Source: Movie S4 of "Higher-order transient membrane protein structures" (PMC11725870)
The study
The authors use HL-1 cells, an immortalized mouse line that behaves like atrial heart cells in culture, and examine how receptors, an ion channel and an enzyme, at their natural expression levels, are arranged in the plasma membrane. They first check which signalling pathways work in these cells.

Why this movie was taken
It is one of four movies characterising the cells, filmed at basal level or with isoproterenol, carbachol or adenosine. File order and caption indicate this is the adenosine one (10 µM); adenosine acts on the A1R receptor. A confluent layer of HL-1 cells is loaded with Fluo-8 AM, a calcium indicator dye (green, brighter when intracellular calcium rises). Single panel. No clock, scale bar or label is visible in the frames seen; frame interval, playback speed and scale are not stated. The file has 1683 frames but only about 417 distinct ones, so many are repeats. It is not stated whether adenosine is present from the first frame.

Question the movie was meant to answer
What does calcium do over time in confluent HL-1 cells treated with adenosine, and how does it compare with untreated cells?

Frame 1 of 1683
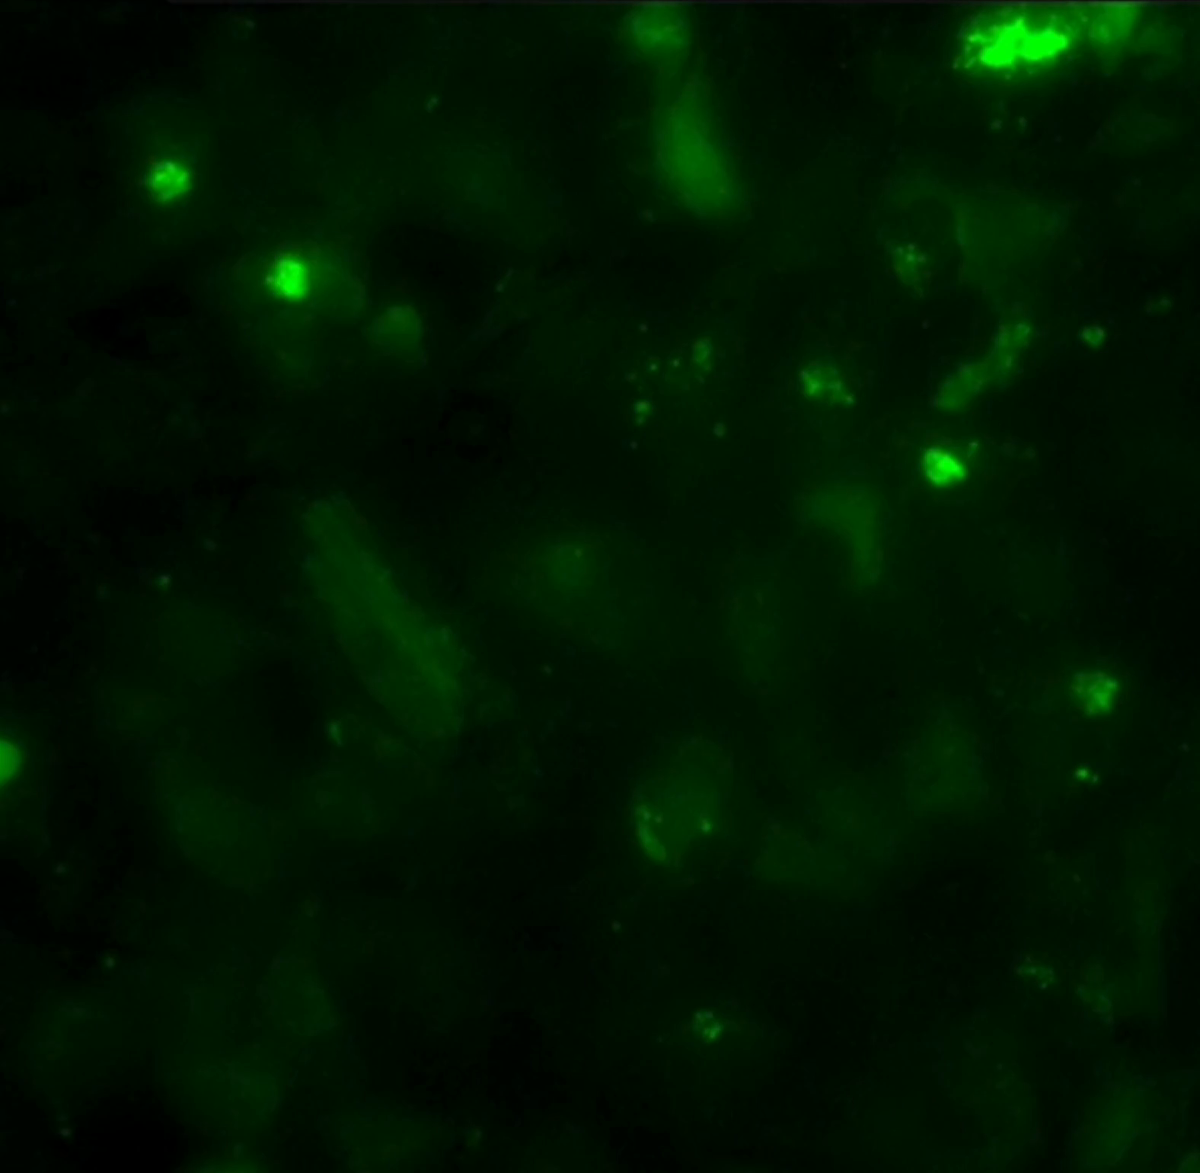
These are HL-1 cells, atrial-like muscle cells that, in healthy confluent culture, fire spontaneously and pass depolarisation to one another through gap junctions. Each action potential opens L-type channels, and the entering calcium triggers ryanodine receptors to release more from the sarcoplasmic reticulum; SERCA and the sodium-calcium exchanger then clear it. Fluo-8 should report each cycle as a brief cytosolic flash. Adenosine tests a brake on this rhythm: in atrial cells, A1R acts through Gi/o to lower cAMP, while Gβγ opens GIRK potassium channels, holding the membrane negative and making beats slower or rarer.

Here most of the layer appears to be at low, resting calcium, since the cytoplasm of most cells barely stands out from background. A few cells, including an elongated one with faint lengthwise streaks, glow moderately throughout, from either higher calcium or more dye, which a single-wavelength indicator cannot separate. The brightest compact, granular clusters are probably dye trapped in organelles, or rounded, damaged cells that no longer control calcium, rather than cells caught mid-beat. One frame cannot distinguish a pause between beats from A1R-induced quiet, and adenosine may or may not be present yet.

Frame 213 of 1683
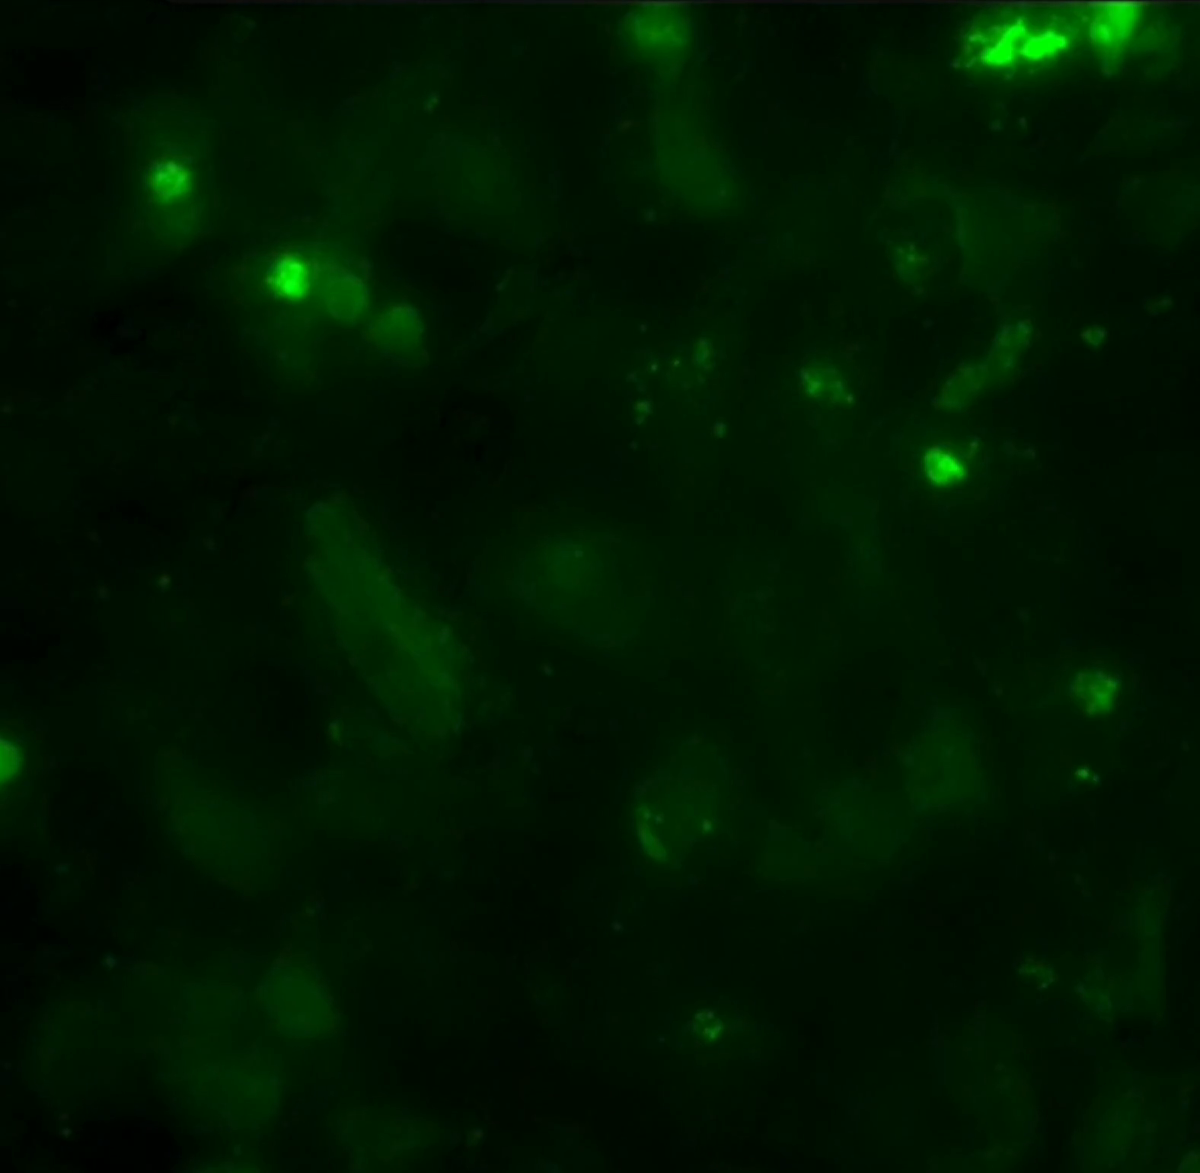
The layer does share a beat, a faint one. At about frame 24, and again at about frame 171, dim cells across the whole field raise calcium together by roughly 7 to 8% of their resting signal, then drift back; the first rise has fully recovered before the second. No travelling front is resolved, so coupled action potentials through gap junctions are the likely trigger, with SERCA and the sodium-calcium exchanger clearing each load. The untreated movie of this study shows stronger shared oscillations of the same sawtooth form.

Larger, slower signals run on top in single cells. The tall cell near the top edge and an angular cell right of centre dim from the start, so frame 1 had probably caught both in the falling phase of a transient. A cell at lower left peaks near frame 100 and has mostly fallen by frame 213. Of two cells beside the bright upper-left cluster, the farther peaks near frame 94 and the nearer near frame 166. These cell-confined rises suggest store release, perhaps through IP3 receptors.

The granular clusters do not rise with the layer, which supports trapped dye, and several have dimmed slightly. The cell beside the upper-right cluster keeps brightening.

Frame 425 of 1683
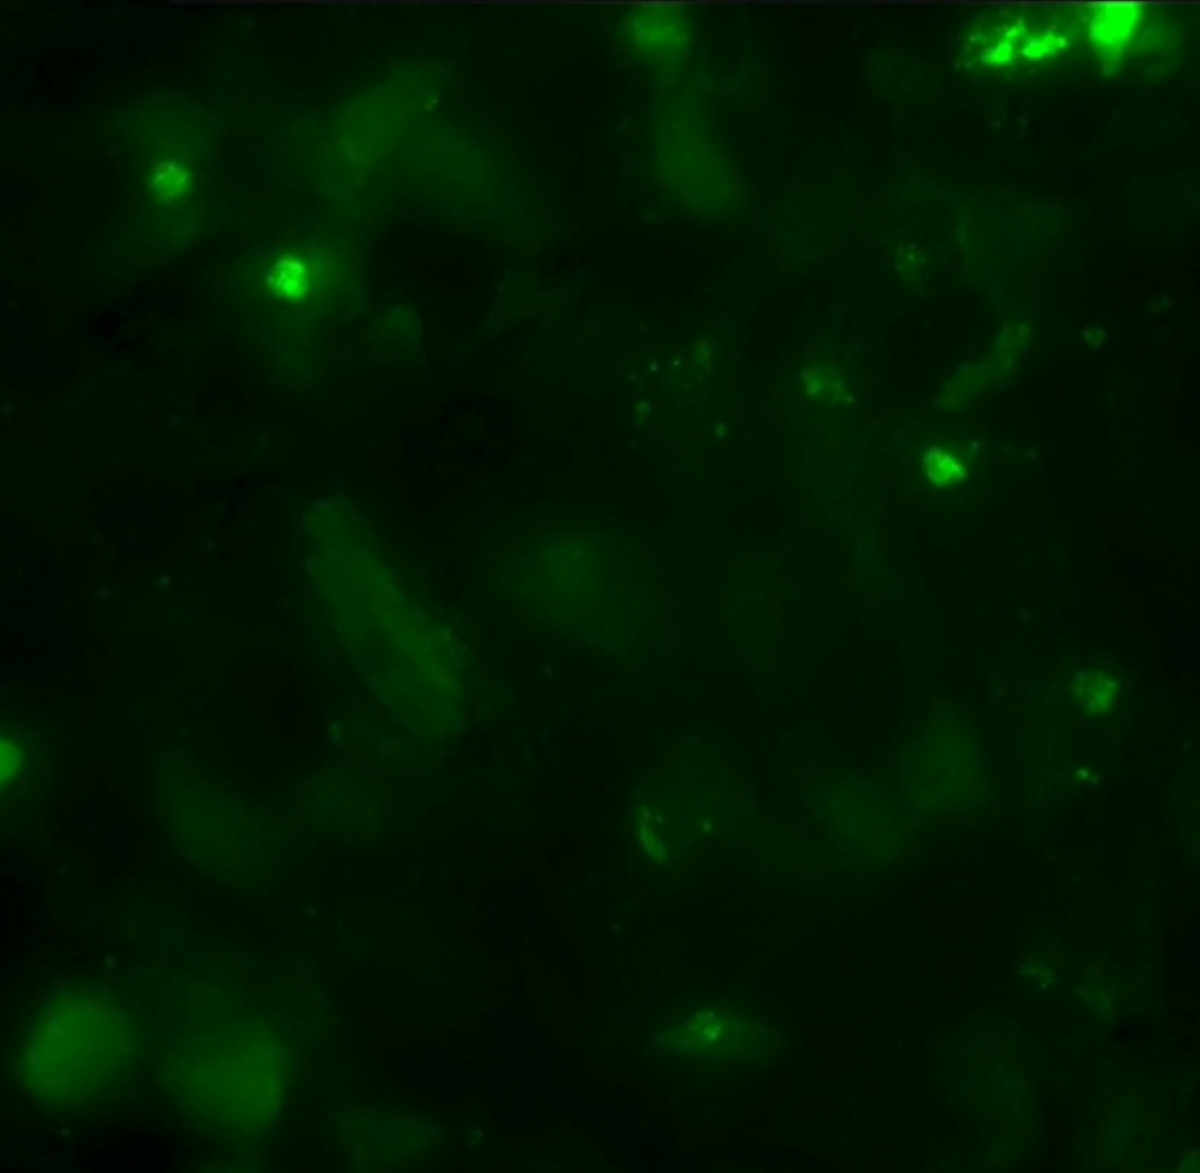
A third shared rise lifts the whole layer at about frame 333, some 162 frames after the second, so the coupled rhythm continues at a slightly longer interval than the 147 frames before it. The layer had returned nearly to its resting level first, but after this beat it stays raised through frame 425, as if release or entry now balances removal for longer.

Slow single-cell responses also move to new cells. At lower left, the small cell raised at frame 213 is back near baseline by about frame 319. The neighbour below it brightens from about frame 244. The next cell outward climbs from about frame 331, overtakes it and is still bright at frame 425. A spindle-shaped cell near the bottom begins about frame 350, brightening around its granular cluster, so that cluster is probably dye held in organelles of a living cell. Two upper-left cells also rise, while the cells beside the bright cluster there fade.

The outer and spindle cells start with or just after the shared rise, so a conducted beat may push cells already close to threshold into larger store release. The cell that began at frame 244 needed no such push, and IP3 passing between neighbours or chance timing remain possible. Adenosine, if present, has not silenced either kind of signal.

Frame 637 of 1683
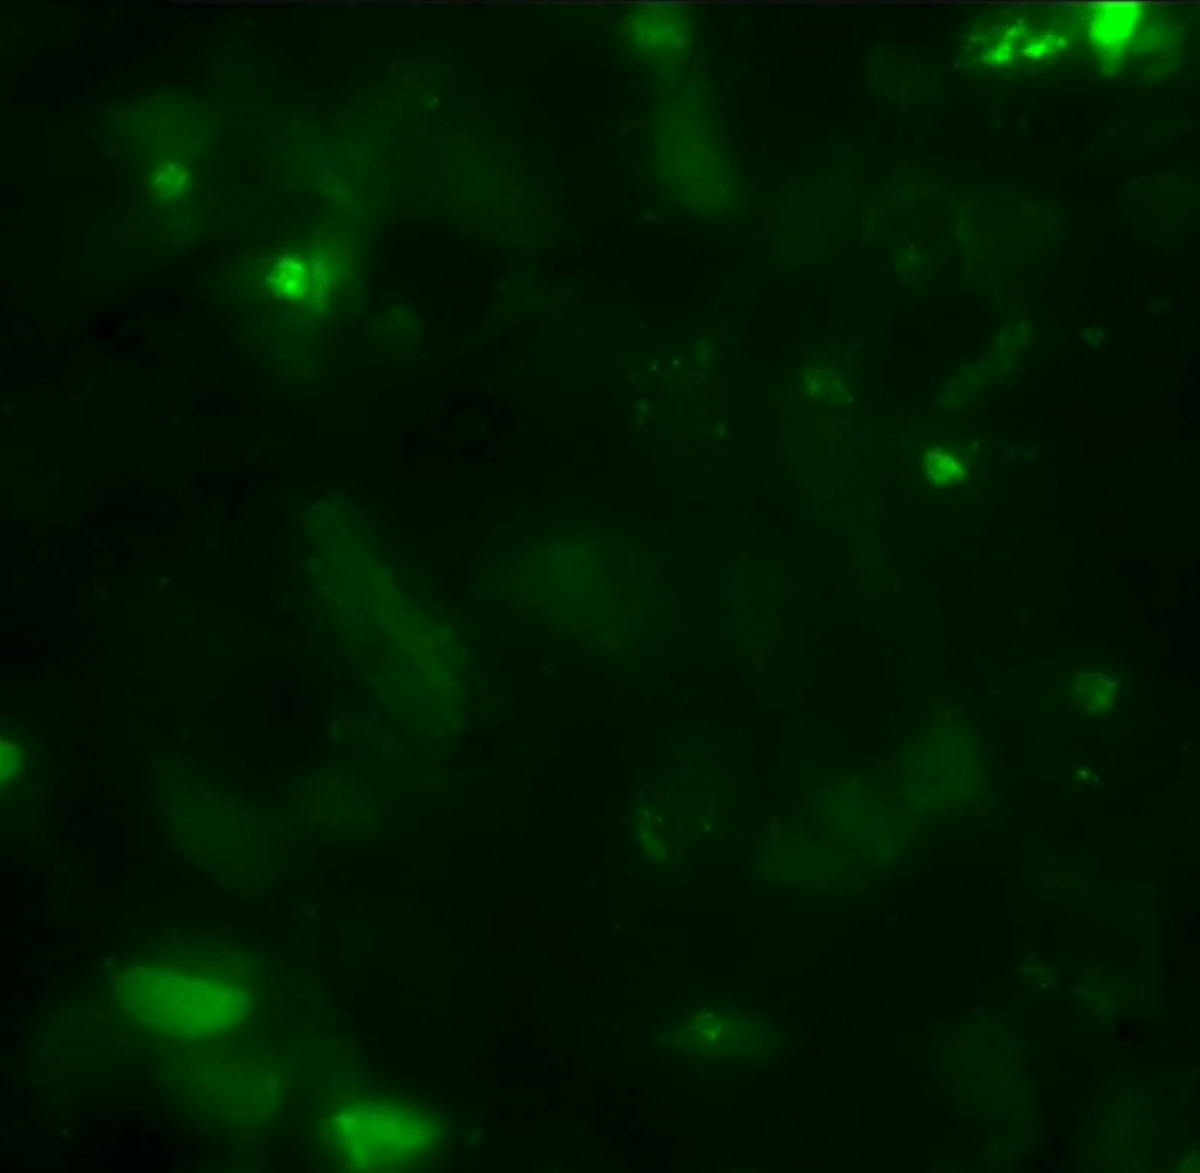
The layer's shared rise comes again only at about frame 600, some 267 frames after the last, so the coupled rhythm is slowing. About nine tenths of the field brightens together, by roughly 8%, from a level that had partly recovered. Longer silence between conducted beats is what A1R would produce by opening GIRK channels, although spontaneous slowing would look the same.

At lower left, larger release passes to another pair of cells. The outer cell fades from about frame 481 and is mostly recovered by about frame 616, and the middle cell declines only partly. The cell at the bottom edge climbs from about frame 523 and the upper cell from about frame 547, and both peak near frame 634. The bottom cell was well on its way before the shared rise, so that beat did not start it, though it falls in the upper cell's steepest climb. The upper cell is the left-hand neighbour of the one that responded near frame 100, not the same cell, so no repeat cycle is shown here. The two new responders flank a cell that had been raised for over 300 frames. IP3 crossing gap junctions is possible, but the delay is too variable for electrical conduction.

At lower right, a third cell beside two faintly raised neighbours peaks near frame 541. The upper-left pair and the spindle cell fall back, so these cells still control their calcium.

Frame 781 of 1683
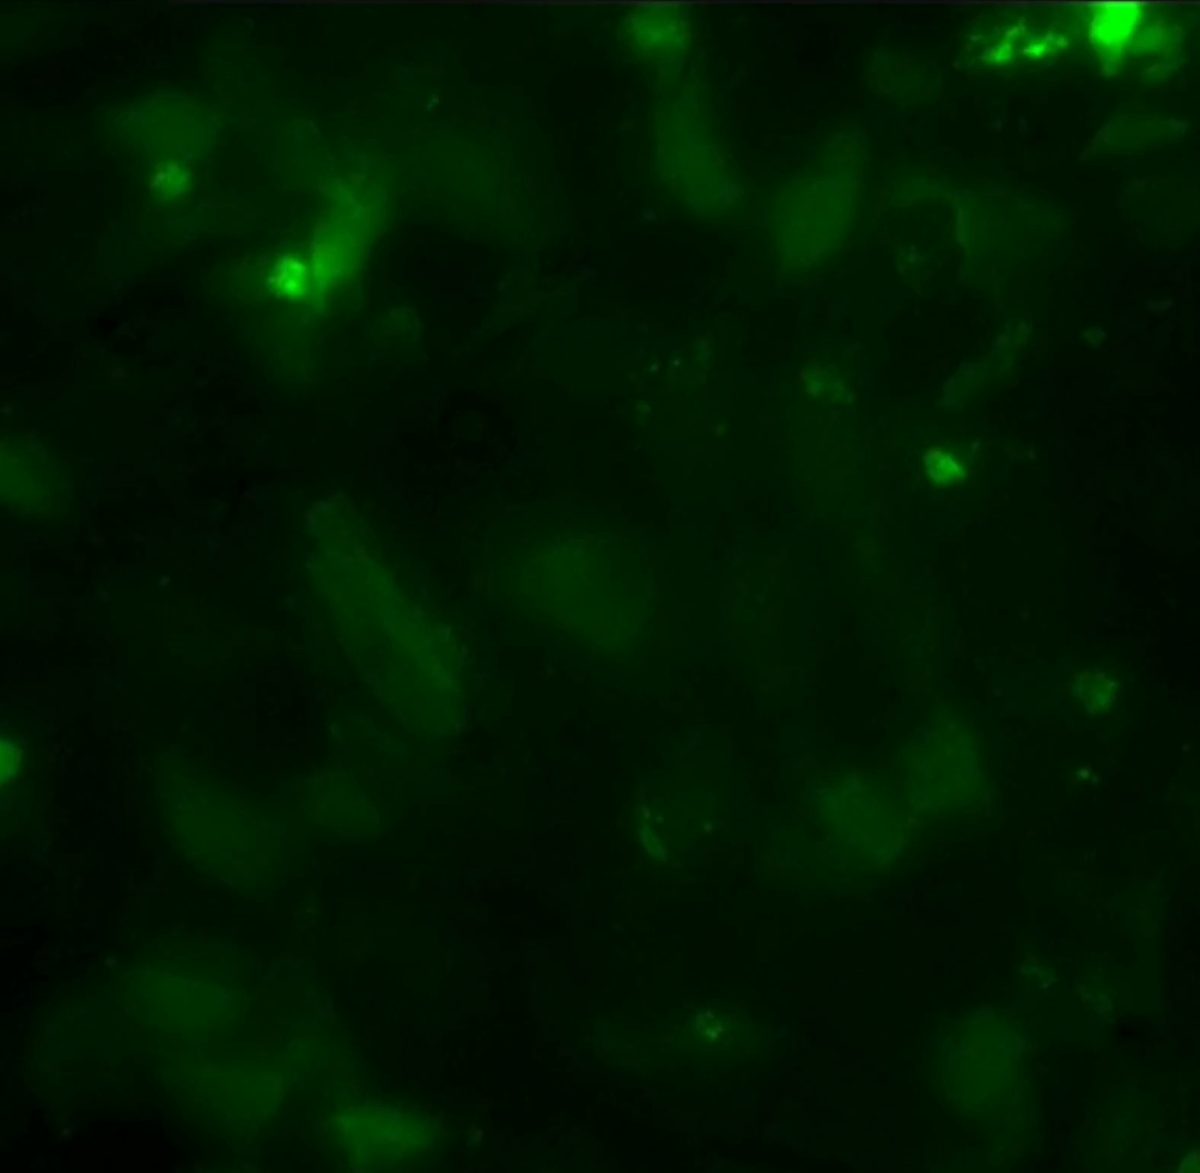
The lower-left pair now clears its calcium while release starts in widely separated cells elsewhere. The upper cell's signal takes about 120 frames to fall through most of its range, against about 70 to rise, as expected if SERCA, the exchanger and the plasma-membrane pump gradually outpace waning release. By frame 781 it is about four fifths recovered.

The elongated cell beside the upper-left cluster brightens progressively after the shared beat at frame 600. Its end next to the cluster leads, bright by about frame 685, and the far part peaks near frame 760. That could be release spreading slowly along the cell, or two overlapping cells. It is not one of the small rounded cells that responded there near frames 94 and 166. At the upper-right edge, a cell that peaked near frame 100 and recovered does rise again, peaking near frame 751; its stores have probably refilled. Cells at the left edge and lower right also rise, and one right of top centre climbs over about 100 frames, from frame 680 to 784.

With mostly unresponsive cells between them, these onsets fit independent oscillators better than a spreading messenger, although local exchange between neighbours remains possible. The layer makes no new shared rise and stays at the level set by the last one, so conducted beats are now rare while single-cell release continues.

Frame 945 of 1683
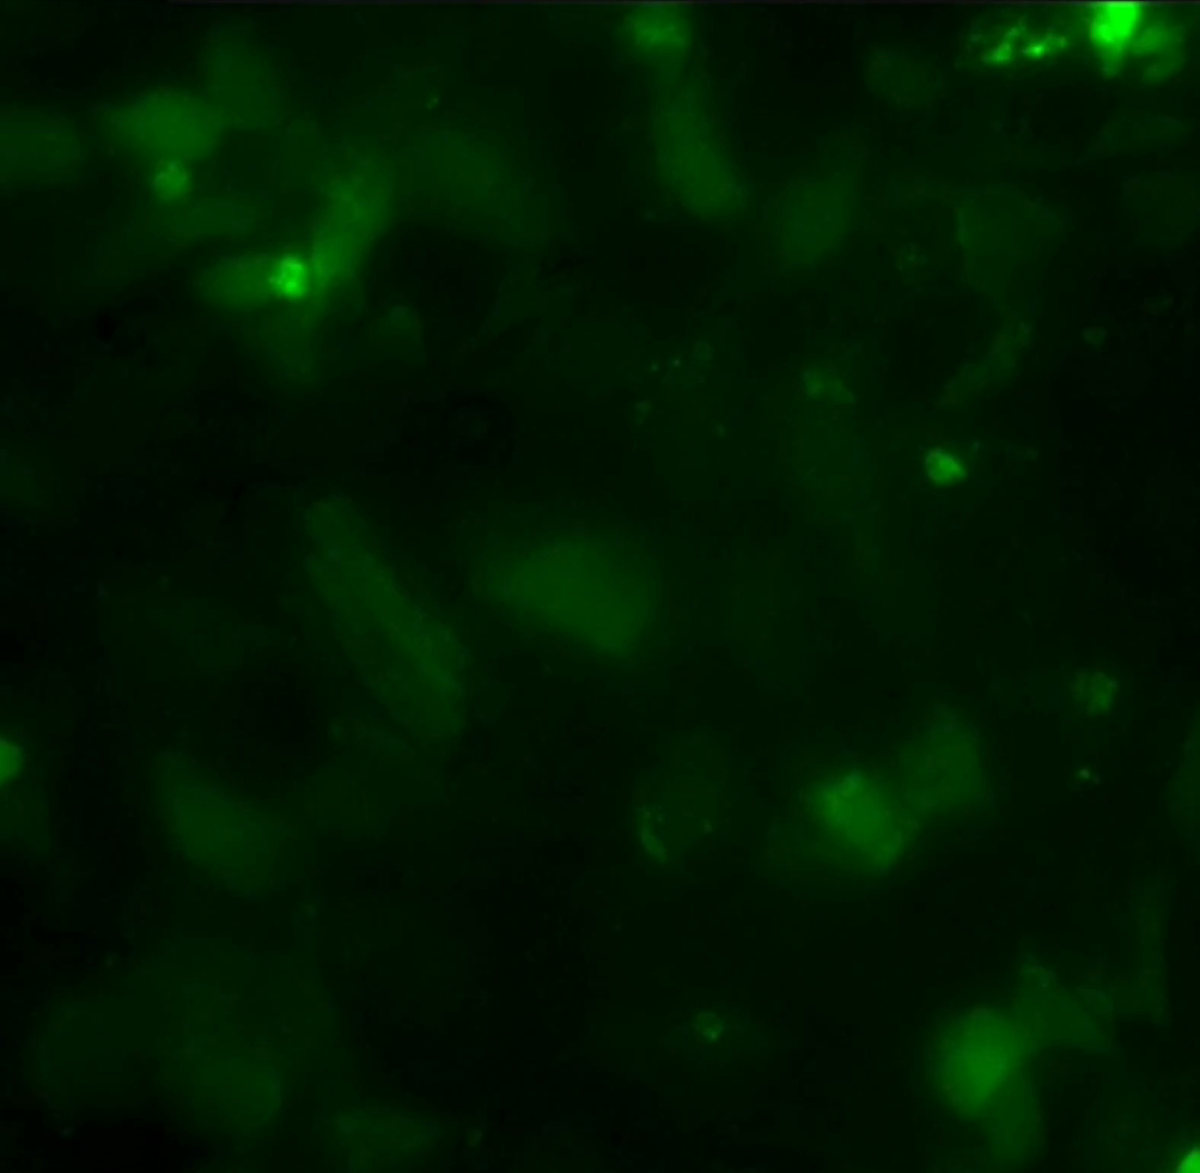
Release now starts in several local groups while the previous responders recover, and the layer still makes no new shared rise, the last having come near frame 600. At lower right, a rounded cell reaches half its rise by about frame 817 and stays bright through frame 945. The angular cell touching it follows about 15 frames later and peaks near frame 889. So short a lag between touching cells suits IP3 or calcium crossing gap junctions, or a shared trigger, better than the much longer delays seen elsewhere. A cell in the bottom-right corner climbs more strongly, through its half-rise near frame 913. Just above the rounded cell's group, one cell of a touching pair climbs from about frame 890 while its partner barely changes, so contact alone does not share the signal.

At upper left, several neighbours become raised by frame 945, including the cell on the other side of the bright cluster and one at the left edge. This clustering revives the case for local coupling or a shared trigger there.

The cell right of top centre peaks near frame 808 and then falls more slowly than it rose: self-amplified release, probably, followed by slower pumping. The lower-left cells are near baseline. Single-cell release is therefore not being suppressed even as shared beats become scarce.

